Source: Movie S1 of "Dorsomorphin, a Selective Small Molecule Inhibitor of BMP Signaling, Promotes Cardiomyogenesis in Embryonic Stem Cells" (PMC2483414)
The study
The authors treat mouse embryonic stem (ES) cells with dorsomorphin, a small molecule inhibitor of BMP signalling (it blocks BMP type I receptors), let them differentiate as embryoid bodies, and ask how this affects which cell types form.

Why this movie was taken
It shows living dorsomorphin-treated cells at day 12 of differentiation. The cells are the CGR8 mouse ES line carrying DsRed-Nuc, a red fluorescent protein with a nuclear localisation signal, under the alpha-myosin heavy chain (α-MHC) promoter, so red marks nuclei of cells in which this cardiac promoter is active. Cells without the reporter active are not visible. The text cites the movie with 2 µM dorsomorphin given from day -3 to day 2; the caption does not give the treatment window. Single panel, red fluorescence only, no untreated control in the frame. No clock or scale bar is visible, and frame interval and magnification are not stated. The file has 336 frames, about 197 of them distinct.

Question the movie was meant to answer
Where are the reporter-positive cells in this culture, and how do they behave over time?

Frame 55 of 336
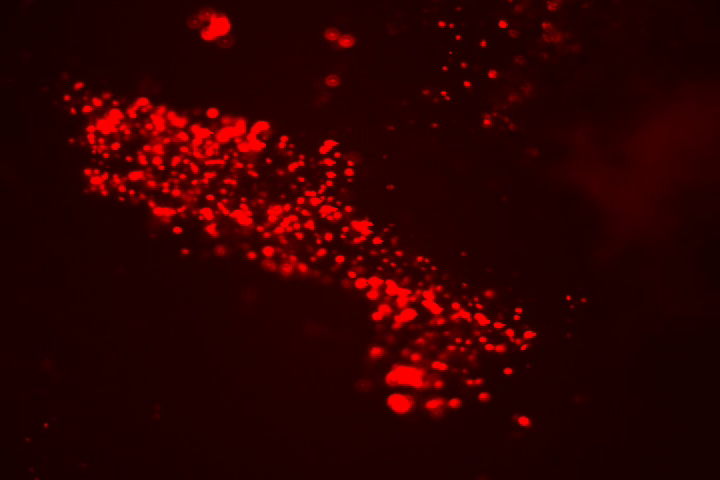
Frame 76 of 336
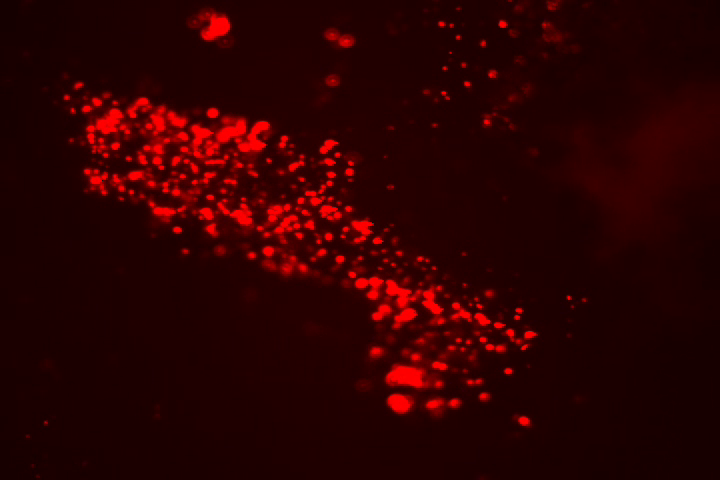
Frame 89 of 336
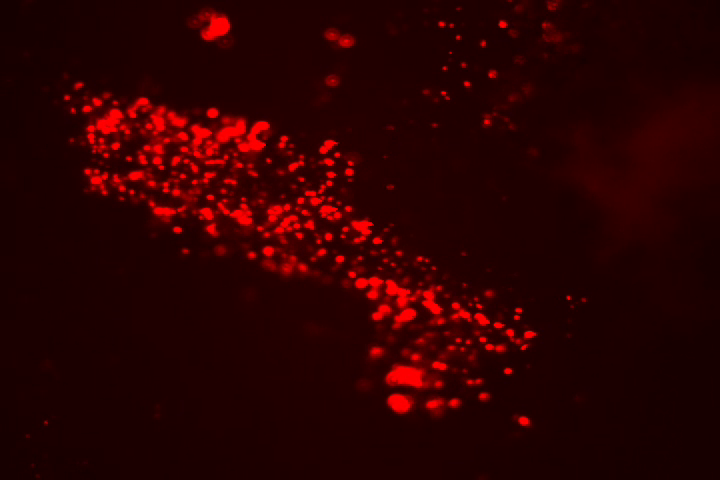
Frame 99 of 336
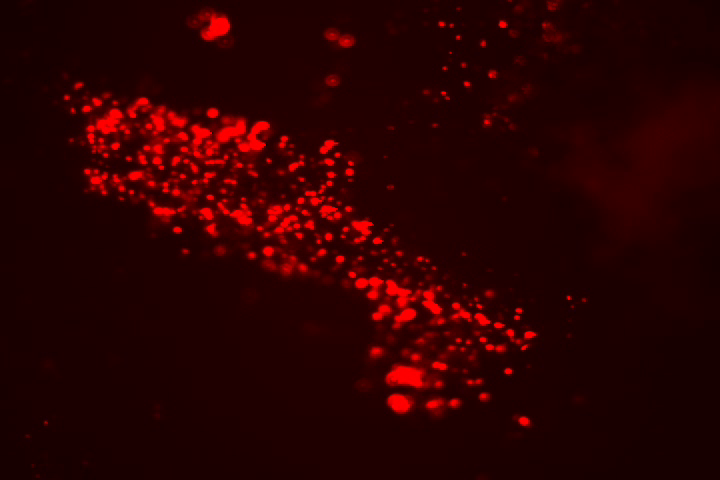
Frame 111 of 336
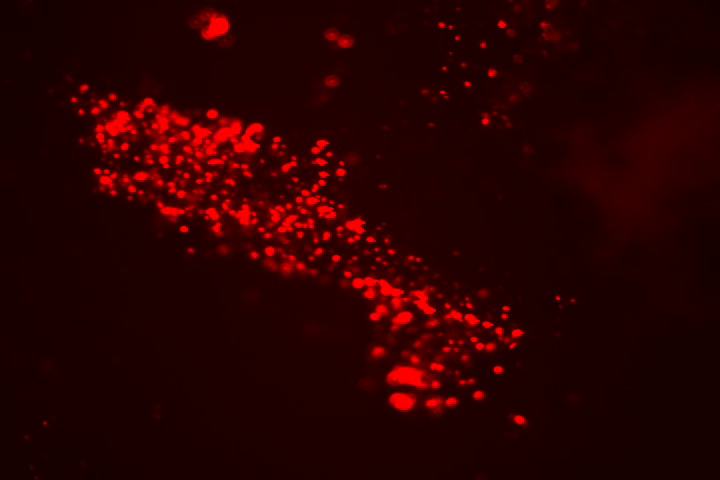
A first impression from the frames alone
A sparse outlying group starts and finishes each resolved beat before the main band. Seen: where onsets are caught (about frames 41-42, 107-109, 139-141, 167, 283-284, 311), the scattered group is well into its displacement while the band's ends have barely moved. It is largely relaxed while the band is still short (frames 111, 171, 289, 316). Around frame 109 its cells approach one another and some move away from the band, which passive pulling by the band cannot produce. Established: coupled cardiac tissue follows its fastest pacing region. Inference: the pacing site may lie in or near this group, outside the densest α-MHC territory. An alternative is an unlabelled pacemaker that reaches this group first, or lighter mechanical load that makes its motion visible sooner.

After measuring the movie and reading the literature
Heart-cell beats start on one side
In one dish of beating heart-like cells made from mouse stem cells, each beat shortens a sparse labelled group and the facing edge of the main band before the band's far ends, so the culture is not strictly synchronous, but the sparse group is not shown to come first.

Two tests this claim needs cannot be run: no electrical or calcium signal exists, and nothing was cut or stained. A third could be run and came out against the title: the scattered group does not start before the whole band.

I tracked nuclei and compared regions only within the same frame, because the file repeats and drops frames irregularly. At the first moving frame the group was further into its own shortening than the band's left end, left-centre, lower right and right end in 10 of 10 beats each, and the difference was significant in 6 of 6 earliest-caught onsets. It was also the most relaxed region in 10 of 10. Its cells converge, with about 6% shortening, so it contracts actively. Same-row comparison rules out camera readout.

The rest of the band tells a different story. Against the mid band the group is nominally ahead in 7 of 10 beats, never significantly. Against the edge of the band that faces it, the group is ahead in 1 of 10; the edge is nominally first in 9, and in 6 of 10 with either of two other boxes, and the difference is not significant in any beat. Displacement hides this, because it ranks the group ahead of the edge; shortening is the fairer measure of local contraction. The left end likewise moves early in pixels, but in 5 of 10 first frames it is being stretched.

So the seen result is a one-sided start: group and facing edge together, far ends later. What drives it is inference. Excitation arriving from the upper-right side is my preferred account (about 65%); a start inside the scattered group is about 15%. Near-simultaneous activation with a quicker twitch (about 20%) and uneven excitation-contraction delay (about 15%) remain open. The group's short twitch could come from cell type, load or calcium handling.

Movie S2 has the same general pattern: the lower part of the focus rises and falls before the top in 5 of 5 beats, although onset and relaxation order over all its blocks agree only weakly (r 0.28). Movie S3 is too coarsely sampled.

The paper calls these areas synchronously beating; all seven figures show no timing. Leading regions in coupled cardiac cultures are ordinary. The nearest paper I opened, PMC7511828, reports such regional order and shows that motion order need not match electrical order. What remains new is a small descriptive case in one reporter culture and one phase-contrast movie.

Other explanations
1) Leading site at or beneath the band's facing edge, or in the dark gap or out of frame, with the group following (part of the 65% above; about 50%). For: edge nominally first in 9, 6 and 6 of 10 beats for three boxes. Against: no CI excludes zero.
2) Near-simultaneous activation with regional differences in twitch speed and load (about 20%). For: group-to-mid-band ratio is about 1.5, 1.7, 1.6, 1.4, 1.4, 1.2 at f311, 139, 107, 283, 255, 41, roughly what shared onset with faster rise predicts. Against: the ratio to left-centre grows towards onset (1.7 at f41, about 4 at f107 and f139, about 6 at f311), and the extrapolated head start excludes zero for left end, left-centre and lower right (0.198 [0.092, 0.347]; 0.060 [0.011, 0.135]; 0.090 [0.028, 0.175]) but NOT for the right end (0.121 [-0.022, 0.373]), mid band (0.021 [-0.027, 0.078]) or tight edge (0.000 [-0.042, 0.128]).
3) Excitation-contraction delay differing by region, so mechanical and electrical order disagree (about 15%). For: reported in hiPSC sheets (PMC7511828). Not excludable here.
4) Passive pulling of the group by the band (<5%). Against: its cells converge and it relaxes first in 10 of 10 beats. Not excluded for the leftward-moving nuclei nearest the band.
5) Camera readout, codec, drift, tracking (<3%). Against: same-row difference, 0.02 px noise.

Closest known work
Nearest: PMC7511828 (opened, passages): hiPSC-cardiomyocyte sheets with field potentials and motion vectors; excitation spreads from one region, but spontaneous contraction starts at several sites and relaxation begins centrally. Same: regional order of contraction and relaxation within a beating culture. Differs: human monolayer, electrical recording. 
PMC6895104 (opened, passages): strain mapping finds contraction origins and propagation between them in beating cardiomyocyte tissue. Same method and kind of result; no reporter.
PMC9583221 (opened, passages): nodal-atrial engineered tissue paced from its nodal end; optical mapping.
PMC3407188 (opened by keyword only, no match): DMH1 in mouse ES cells.
PMC9135279 (abstract only): pacemaker-origin software.
What is left as new: only the description of this order in dorsomorphin-induced mouse ES cultures, one red-reporter field plus Movie S2.

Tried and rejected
Aligning beats into one sub-frame waveform failed: drops are irregular, so no delay in milliseconds is given. Fraction-of-peak displacement alone was rejected as proof of lead: by that measure the group beats every band region including the tight edge in most nuclei (22 of 24 at f107), while shortening reverses the edge comparison. The wide "edge" box (330-480, 150-300) had suggested the group led the edge in 10 of 10 beats (significant in 2 of 6); it includes the lower tail and was replaced by tighter boxes. Order within the group (right part nominally earlier than left in 5 of 6 onset frames) had wide bootstraps and is not claimed. The split-half r of 0.98 for Movie S2 cut across frames, not cleanly by beat, and is replaced by per-beat correlations. Some tracks fail (nuclei 61 and 208 at f109). Movie S2's left patch has an extra crossing near 181-185 at a whole-frame jump; not interpreted.

